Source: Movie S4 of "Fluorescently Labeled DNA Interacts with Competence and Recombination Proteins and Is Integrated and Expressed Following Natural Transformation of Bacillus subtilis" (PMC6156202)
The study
The authors add DNA covalently labeled with fluorescent dyes to competent B. subtilis and follow it by microscopy, including time-lapse in a microfluidic device.

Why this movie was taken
To follow added DNA and its matching chromosomal site in the same living cells. The strain is B. subtilis 168 amyE::Pxyl-comK thrC::Pspank-parB-gfp(ery); xylose-induced ComK raises the fraction of competent cells. ParB-GFP binds a parS site in the construct, marking the thrC locus as a focus. The added thrC-spec DNA carries DyLight 650 and is homologous to thrC. Single-panel overlay: green is taken to be ParB-GFP, red DyLight 650 (Cy5 channel) and blue the transmitted-light image; the colours are not stated in the caption. The caption says one image per minute for 15 min, but the printed clock runs from about 0 to 20 min over 11 frames, about 2 min apart. Time since DNA addition is not stated. 100× objective; scale bar 5 µm.

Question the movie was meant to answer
Where are the labeled DNA and the marked locus relative to each other over time, and can their positions be compared?

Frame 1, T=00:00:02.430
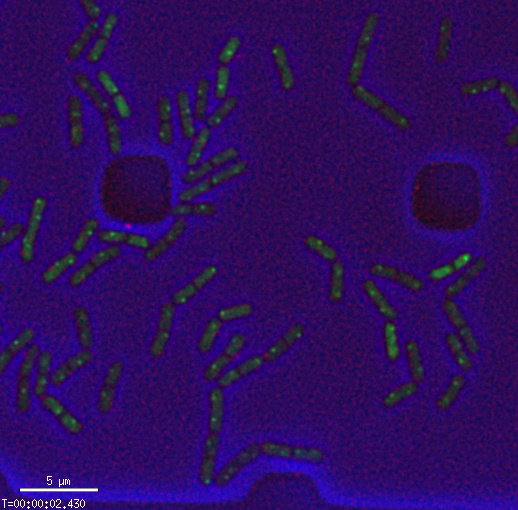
These rod-shaped *B. subtilis* cells carry an inducible *comK*, so xylose pushes more of them into competence, although no reporter here shows which ones responded. In competent cells, other work shows that a pseudopilus and the receptor ComEA capture double-stranded DNA. One strand is degraded, and ComEC passes the other through the membrane. Inside, DprA and RecA load onto that strand, and RecA pairs it with homologous chromosomal sequence, here *thrC*. The movie asks whether DyLight 650-labeled DNA and its target can be followed together in a living cell.

The target is already marked: ParB-GFP gathers at *parS* into small foci over a diffuse pool of unbound protein. Many cells show two or more foci, some spaced along the rod, as expected if growing cells hold replicated, segregating copies of the locus. Reporter level varies between cells, and a few bright ones partly hide their foci in the diffuse signal.

Labeled DNA is much scarcer. The clearest DyLight spot lies between a pillar and the cell beneath it, so it is probably DNA stuck to the device or a cell surface. Fainter specks along some cell edges could be bound DNA but barely exceed noise. No labeled DNA convincingly sits with a ParB-GFP focus yet, and this overlay cannot separate surface-bound from imported DNA.

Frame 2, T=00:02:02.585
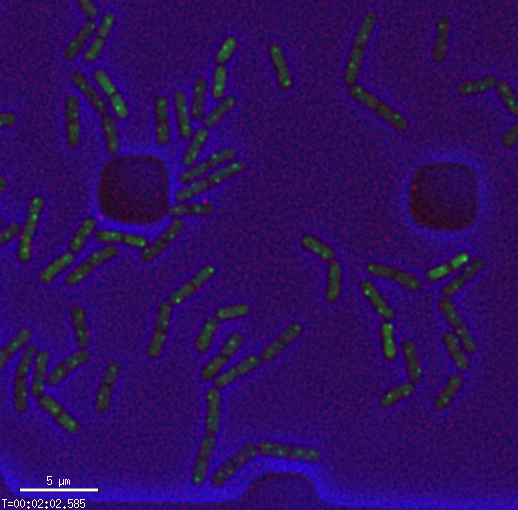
The marked *thrC* loci are staying in roughly the same parts of their cells, as expected for a site carried on a compact, tethered chromosome. In one pair of sister cells, the ParB-GFP foci remain near the two outermost ends after two minutes, and most foci elsewhere shift only slightly within their rods. Some fade or sharpen, which could be loci moving in and out of focus rather than ParB leaving *parS*. Two minutes is too short to show much growth, and no division is evident.

The labeled DNA is less settled. The DyLight spot beneath the pillar has gone, so it was not firmly stuck there as I suggested; it probably detached, although bleaching or loss of focus is possible. Two new DyLight spots lie beside the same pillar. One is off its lower left corner, about 0.6 µm from the nearest cell, so it is either loose or on the device. The other lies about 0.3 µm outside the outer cell of the short pair touching the pillar. It may be DNA caught at the cell surface, but one frame cannot show binding or uptake, and it does not overlap a ParB-GFP focus.

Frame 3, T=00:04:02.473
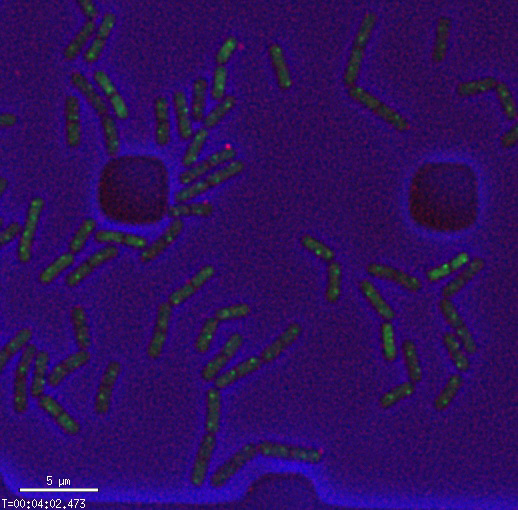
Labeled DNA is now turning up at the edges of several cells. The brightest DyLight spot sits on the flank of a rod beside the left pillar, close to its pole, where none was visible two minutes ago. Others lie at or just beyond the ends of two cells, with a fainter one at a third. These may be DNA molecules captured by competent cells. The membrane channel sits at a pole in other work, but pili that draw DNA through the wall form at many places on the surface and average about 0.5 µm long [PMC10564135], so DNA on a flank or just off a cell could also be held. Chance contact is still possible. The spot noted earlier beside the short pair touching that pillar remains in place at the same cell edge, perhaps held there.

The *thrC* loci mostly keep their places. In the brightest sister pair, a ParB-GFP focus now stands out near the inner end of one cell, probably through a small movement or focus change. No DyLight spot clearly overlaps a ParB-GFP focus, so the DNA is seen at the cell edge, not at its target.

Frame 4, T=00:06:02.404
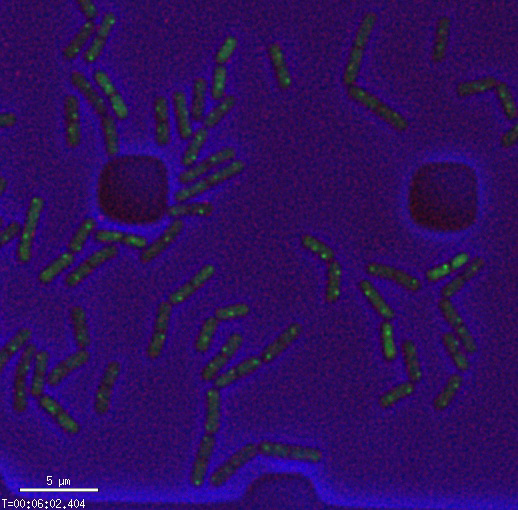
Most of the DNA at the cell edges has not stayed where it was. The bright DyLight spot on the flank of the rod beside the left pillar has gone, as have the two at or just beyond cell ends, which weakens my suggestion that these were captured molecules. Brief contact followed by release is probably the simplest explanation. Import and spreading, bleaching or loss of focus would look the same at this interval.

Two spots have lasted. The one off the pillar's lower left corner, blurred two minutes ago, is sharp again in the place where it appeared at 2 min. It is more than half a micrometre from any cell, so it is probably DNA on the device. The other, weaker now, remains on the outer cell of the short pair touching the pillar and is the best candidate for bound DNA, although DNA on the glass beside the cell would look the same. A ParB-GFP focus now stands out in this cell, but on its far side, about 0.7 µm from the DNA. Elsewhere the *thrC* foci largely hold position, including the inner-end focus in the bright sister pair.

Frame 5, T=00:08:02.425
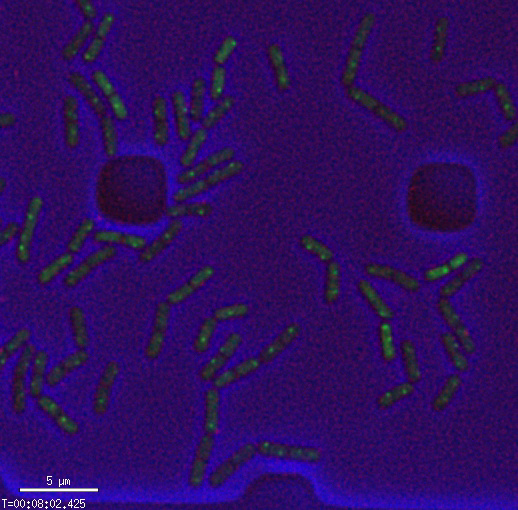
Labeled DNA makes new contacts while two older spots stay put. The DyLight spot off the left pillar's lower corner is only slightly dimmer and has not moved, which fits DNA stuck to the device. The spot on the short pair touching the pillar is also fainter but in the same place after six minutes, so it is still the best candidate for DNA held at a cell.

A new spot sits at the cell edge where two rods meet end to end above the lower wall. Another lies within the outline of a rod in the right-hand group, nearly half a micrometre from that cell's ParB-GFP focus. It could be DNA inside the cell, in its wall, or resting on top. Given how earlier spots came and went, neither is yet evidence of uptake.

Many ParB-GFP foci are dimmer, including those in the short rod below the pillar and one above it, while a few elsewhere have sharpened. In the long rod to the left, the visible foci sit at different points along its length, so loci may have moved or different copies may be in focus. Focus drift or bleaching is more likely than ParB leaving *parS*.

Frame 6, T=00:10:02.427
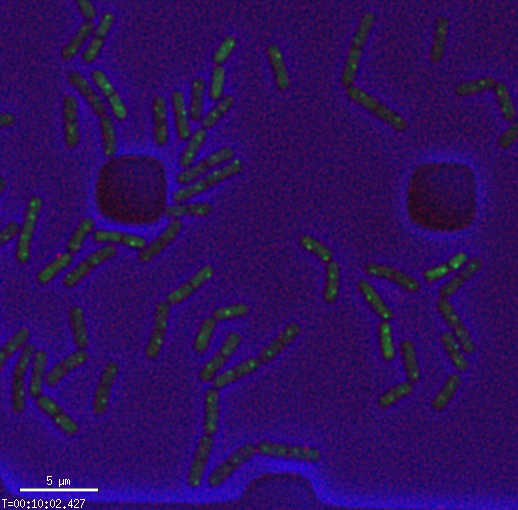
Labeled DNA keeps meeting cells without clearly staying. The DyLight spot between the two end-to-end rods above the lower wall is gone, and the one within a rod of the right-hand group has also gone. The spot that had lasted on the short pair touching the left pillar cannot be seen now, and the one off the pillar's corner is faint; release, bleaching or defocus could each explain this. A new, bright spot sits against the outside edge of a rod below and left of the left pillar, near the pole facing its neighbor. A weaker one lies along the edge of the rod over the wall's bump. The first could be DNA held by uptake machinery near a pole, but it sits at or just beyond the cell boundary, so surface contact is the safer reading.

The ParB-GFP focus in the short rod below the pillar is bright again. Bleaching would not reverse, so its earlier dimming was probably defocus or locus movement. The long rod to the left now shows foci near both ends and another inside the upper one, consistent with several *thrC* copies coming in and out of focus. Neither new DyLight spot overlaps a *thrC* focus.

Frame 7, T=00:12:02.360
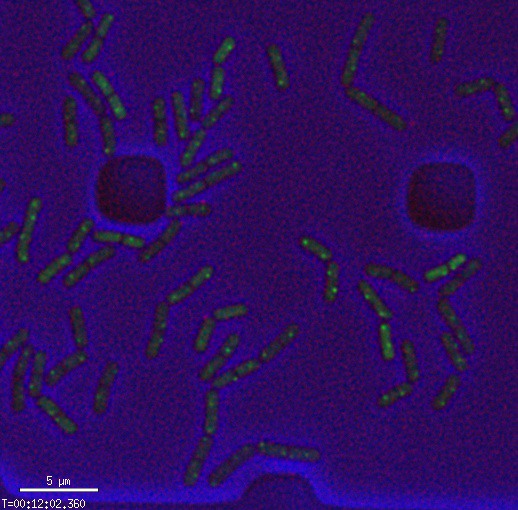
Most contacts between DNA and cells are still turning over within two minutes, but one has come back. The bright DyLight spot by the rod below and left of the left pillar is gone, as is the weaker one on the rod over the wall's bump. On the short pair touching the pillar, however, a spot is visible again exactly where one sat from 2 to 8 min, about 0.2 µm outside the cell outline. One molecule that went briefly out of focus is the simplest reading, which would make this a ten-minute attachment to the cell or to the glass beside it. It also warns that a vanished spot need not have been released or imported. A new, modest spot sits at or just beyond the upper tip of a short rod in the lower center, where it nearly meets its neighbor; its residence is unproven.

Many rods carry a narrow mid-length gap in diffuse ParB-GFP, as they have since the start, with *thrC* foci on either side, clearest in the rod at lower left. The gap is only about 0.2 µm wide, so these are probably pairs of sister cells already split by a septum, which would explain many of the multiple foci. Neither DNA spot overlaps a *thrC* focus.

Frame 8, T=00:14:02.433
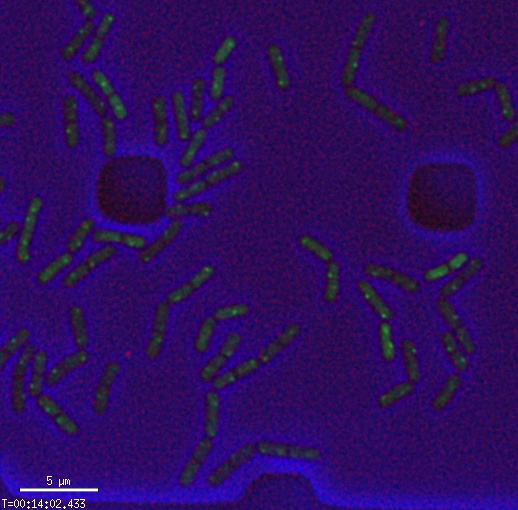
The DNA that last appeared at a cell tip has not stayed. The DyLight spot at the short rod in the lower center is gone. So is the longer-lived one on the short pair touching the left pillar, although it has vanished and returned before. The two clearest spots now lie in open medium, one between rods at lower left and one just off a rod at upper right. Labeled DNA is therefore still arriving away from cells, whether drifting or settling on the chamber, so a spot beside a cell may be chance proximity.

The *thrC* foci keep changing inside nearly stationary cells. In the thin rod above the left pillar, the visible ParB-GFP focus is now near the lower end instead of the upper, probably because a different copy is in focus. The focus at the pillar-side pole of the rod below it has faded. Neither DyLight spot is inside a cell, so no DNA–locus distance here would bear on recombination.

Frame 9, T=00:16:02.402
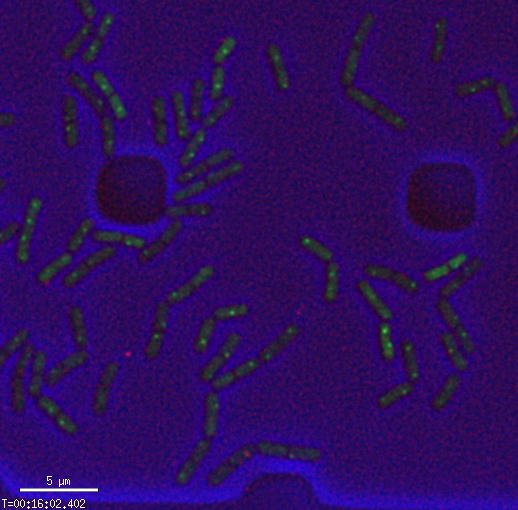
One labeled DNA molecule, or a small clump, is probably stuck to the chamber surface. The DyLight spot in open space between the lower-left rods is in the same place after two minutes and brighter. Its brightening is probably better focus, and it shows that DNA can persist here without any cell. The spot at upper right has gone.

A new DyLight spot lies within the outline of the rod over the wall's bump, less than a micrometre from the pole facing its neighbor. It could be DNA taken into the wall or the cell, but DNA lying on top would look the same, and its persistence is untested. Only a faint ParB-GFP peak lies near it, about 0.2 µm away and within the optical blur. That is not evidence of pairing: the foci are so dense that about four in ten random points inside these cells fall within 0.3 µm of one.

The *thrC* foci still flank mid-length in the lower-left rod, supporting two segregated copies. A nearby rod has lost its two clear foci, and about a quarter fewer foci stand out across the field than two minutes ago, so a focus shift probably dominates and could hide the locus in the rod with the DNA.

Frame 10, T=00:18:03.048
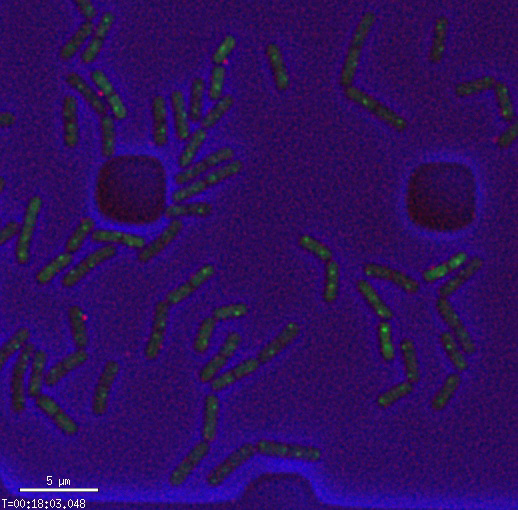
More labeled DNA is touching cells now than at any earlier time point, mostly at cell edges. New DyLight spots sit on the flank of a lower-left rod near its free pole, between the bright sister pair and its neighbor above the left pillar, and at the junction of two end-to-end rods farther right. Weaker ones lie by a rod tip at the far right and along another rod's side. Competent cells may be binding some of this DNA, but all these contacts are new, so none shows retention or import.

The spot in the rod over the wall's bump is gone, leaving no evidence of stable uptake there. The DNA stuck in open space has dimmed in place, through bleaching, defocus or partial release, so loss of DyLight signal need not mean uptake.

On the lower-left rod, a faint ParB-GFP signal lies roughly a third of a micrometre from the DNA. This is close but not overlapping, and with the DNA at the boundary it is no evidence of pairing with *thrC*.

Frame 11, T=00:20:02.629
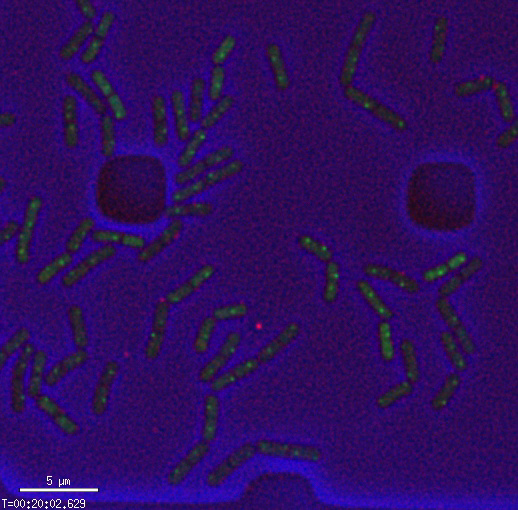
Labeled DNA is still exchanging at cell surfaces faster than the two-minute interval can follow. The DyLight spots on the lower-left rod's flank, beside the bright sister pair and at the end-to-end junction above the left pillar have all gone, so none of them showed retention. New ones lie where two rods meet in the lower center, on the edge of the rod at the pillar's lower right corner, and along and at the junction of two rods at far right. Uptake pili can hold DNA at many places on a cell in other work [PMC10564135], and junctions may also simply trap it. The brightest spot lies in open medium, and the surface-stuck one persists, somewhat brighter than at 18 min. Bleaching would not reverse, so its dimming was probably defocus, and cells are not needed for a spot to appear or stay.

The *thrC* loci largely keep their cellular positions, with some ParB-GFP foci sharpening. Their positions can be compared with the DNA at each time point, but no DNA spot has been followed inside a cell to its locus. Neither uptake nor pairing is demonstrated here.

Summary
In competent *B. subtilis*, other work shows that surface machinery captures double-stranded DNA and passes one strand inside, where RecA pairs it with matching chromosomal sequence. Here that target is *thrC*, marked by ParB-GFP bound at *parS*. Many rods hold two or more ParB-GFP foci over a diffuse pool, and many are already split at mid-length by a narrow gap, probably a septum, with foci on either side. These loci mostly keep their cellular positions for 20 min, while individual foci brighten or fade, probably through local motion and focus.

DyLight-labeled DNA is sparse, and most spots at cells are gone by the next frame. It is not placed at random: about two thirds of the distinct clear spots (23 of 35) lie at or just outside a cell edge, a zone covering about a fifth of the field. One spot at the edge of a cell touching the left pillar is seen from 2 to 8 min and again at 12 min. Away from cells, one spot stays by the same pillar from 2 to 8 min and another in open space from 14 to 20 min, so DNA also sticks to the device. Brief surface contact is the simplest reading for most spots; import followed by dispersal, bleaching or defocus cannot be excluded.

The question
Partly. The two signals can be compared within single living cells. *thrC* foci lie inside the rods, while nearly all cell-associated DNA lies at or just beyond cell boundaries. Only two clear spots lie within a cell outline, at 8 and 16 min, and each is gone two minutes later. The closest approach, at 16 min, puts DNA about 0.2 µm from a faint ParB-GFP peak, within the optical blur. About four in ten random points inside these cells fall within 0.3 µm of a focus, so this is expected by chance. Tracking over time mostly fails: the one long-lived spot at a cell stays outside its outline and never moves toward the locus. The overlay cannot separate bound from imported DNA, so the movie demonstrates neither uptake nor approach to *thrC*.

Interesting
1. The rods lengthen by only about 4–5% in 20 min, and none clearly divides. Growth is slow but not stopped. Competent cells can hold off growth for more than 90 min after return to fresh medium in other work [PMC4474612], but in Movie S5, given as the same strain, two rods lengthened by about a third in 45 min and cells divided. Nutrients or imaging stress could also slow growth here. I am fairly sure of the observation, not the cause. Compare cells without xylose, using a competence reporter.

2. Two end-to-end rods above the lower wall remain end to end while the lower one tilts from about 10° to 45°, mostly after 10 min. The upper rod moves about 0.5 µm toward the wall, so the pair may be folding at a flexible link between incompletely separated sisters; flow or adhesion could also contribute. The swing is clear, the link uncertain. Test with membrane and wall stains, and by varying flow.

3. DNA favors cell edges but not only poles. Spots sit on flanks and where rods meet, the latter at 8, 18 and 20 min. Uptake pili averaging about 0.5 µm form all over the surface in other work [PMC10564135], which could hold DNA just outside the outline; nonspecific sticking to the wall would look the same. The edge preference is fairly secure, its cause is not. Test with faster imaging, DNase washes and a ComEA or pilus mutant.

